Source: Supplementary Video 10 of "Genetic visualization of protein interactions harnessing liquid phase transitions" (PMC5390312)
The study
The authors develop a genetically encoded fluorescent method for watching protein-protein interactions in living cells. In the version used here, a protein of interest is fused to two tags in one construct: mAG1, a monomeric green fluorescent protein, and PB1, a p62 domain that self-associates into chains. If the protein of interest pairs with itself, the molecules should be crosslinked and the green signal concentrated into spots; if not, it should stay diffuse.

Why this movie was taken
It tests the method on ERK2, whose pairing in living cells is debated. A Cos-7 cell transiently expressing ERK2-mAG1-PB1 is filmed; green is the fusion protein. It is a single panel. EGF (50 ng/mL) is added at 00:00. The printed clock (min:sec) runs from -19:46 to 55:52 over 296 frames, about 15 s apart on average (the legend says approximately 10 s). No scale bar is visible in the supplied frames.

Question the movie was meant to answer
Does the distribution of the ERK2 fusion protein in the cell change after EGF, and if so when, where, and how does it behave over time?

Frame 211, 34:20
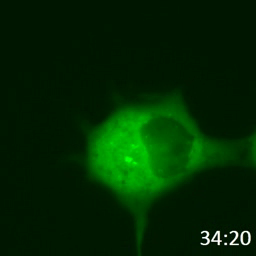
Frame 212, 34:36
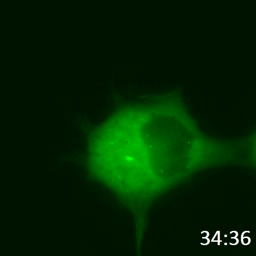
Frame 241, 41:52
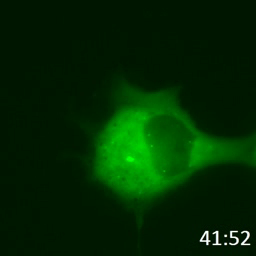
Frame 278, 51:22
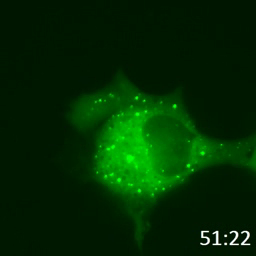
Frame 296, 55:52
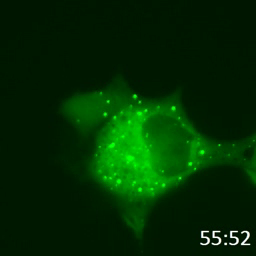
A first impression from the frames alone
ERK2 condenses a second time about 42 min after EGF, with no further EGF addition indicated. Seen: the first-wave condensates are almost gone by 31:49 and the fusion stays diffuse to about 42 min. New cytoplasmic spots then appear and are widespread by 51:22. The background announces one EGF addition and no recurrence. Known: ERK activity can pulse or oscillate in single cells under constant EGF. Inference: the assemblies may report a renewed, cell-specific pulse of ERK activity, so they could act as a reversible readout of ERK dynamics. Autocrine ligand, light stress, or mechanical signalling from respreading could also cause it.

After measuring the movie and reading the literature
ERK2 droplets return 45 minutes after EGF
In one cell, ERK2 droplets that formed after a single EGF dose were nearly gone by about 35 minutes and re-formed from about 44 minutes; the source paper already shows and plots this same cell as one of 9 oscillating cells out of 21.

What is not tested comes first. No ERK activity sensor was in this cell, and no inhibitor was added between the two waves, so the cause of the second wave is inferred. The paper's inhibitor test gave drug before EGF, with example images at 5-8 min.

The observation holds in this one cell. The ERK2 fusion condensed into about 150 spots by 8 min after EGF, fell to 5-10 detected spots at 35-42 min, and rose again from about 44 min to about 60 spots at 52-54 min. Half of the second rise is reached at 48-51 min in all three parts of the cell, so 42 min is slightly early. Real spots implanted into gap frames were recovered in 59-88% of trials. The file has brightness steps, but none during the second rise, and no repeated frames. One check went the other way: foci near the nucleus are wider in the gap than in either wave. They are few and faint, but mild defocus there is possible. It would not easily make new spots appear and brighten over several minutes.

In the other ERK2 movie, Video 11, one wave fades and does not return, with the detector working there. So 1 of 2 movies shows recurrence, as the authors intended: Fig. 6c shows this same cell as 'cell 1', plots its second rise, and reports 9 oscillatory and 12 transient cells of 21. Text and Supplementary Table 1 call it pulsatile. The finding is in the source paper, including the comparison with ERK pulses.

A second pathway pulse is the best explanation, about 70%. First-wave spots mostly need MEK, PB1-mAG1 alone is diffuse in Cos-7, and other single-cell work finds mixed transient and oscillatory ERK activity under sustained EGF. Against it, 12 of 21 cells do not recur, and cell shape changes in parallel: rounding as spots dissolve, respreading as they return. Crowding is disfavoured by mean brightness, which rises as spots dissolve and is flat as they return, though thickness confounds this.

The new lobe grows about 6 min before the spots, but spots in the lobe do not lead those in the body. Protrusion-started ERK pulses are published. With one cell, this is only a lead.

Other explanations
1. Respreading or a new protrusion sets off the second pulse (a possible trigger within the main explanation): about 25%. For: lobe area reaches 25% and 50% of its rise at 39.4 and 41.9 min, about 6 min before spots; PMC6220176 reports ERK pulses started by protrusions in MCF7 and HeLa cells. Against: within the cell the lobe does not lead, half-maximum 48.3 min in the lobe and 48.8 in the body; one cell.
2. Change in concentration, thickness or volume, independent of ERK: about 15%. For: the cell contracts as wave 1 dissolves and respreads as wave 2 forms. Against: mean signal rises 54 to 84 while wave 1 dissolves and stays 84-87 while wave 2 forms, opposite to crowding; thickness confounds widefield brightness.
3. Imaging light or stress: about 8%. Against: only slow, few spots before EGF, and Video 11, on a similar clock, has no second wave. No no-EGF control of this length was found.
4. Autocrine ligand or serum input: cannot be separated from the main explanation; medium held 10% FBS.
5. Focus, rounding or display effect producing the gap: about 5%. For: wider foci in the gap. Against: visible nuclear foci, implant recovery, progressive growth of new spots.

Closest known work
PMC5390312 (opened; source): same cell, same event, shown, plotted and named. Nothing of the finding is left as new.
PMC4670727 (opened in part): EKAR2G sensor; sustained EGF or NGF gives transient, oscillatory or sustained single-cell ERK activity. Different readout and cells.
PMC6220176 (opened in part): protrusions start ERK pulses, repeated under continuous EGF in MCF7; no condensates.
PMC5799161 (opened in part): homoFluoppi for STAT3, reversible on ligand washout; no spontaneous recurrence in the passages read.
PMC5206726 (abstract only): model of EGF-driven ERK relaxation oscillations of 1 h or longer.
PMC6387119 (abstract only): review that mentions oscillatory ERK activity.

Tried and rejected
Site memory: at chance. Lobe-first spread: not supported, lobe 48.3 and body 48.8 min. Per-spot onset by back-tracking: unreliable because persistent spots enter. Focus width test: did not clear the gap fully. Neighbour synchrony: right-edge spots rise from 3 to 8-12 after 50 min, but the strip contains the bridge and the neighbour is mostly out of frame. Searches for the cited nuclear-oscillation work and for light-induced ERK activation gave nothing direct.

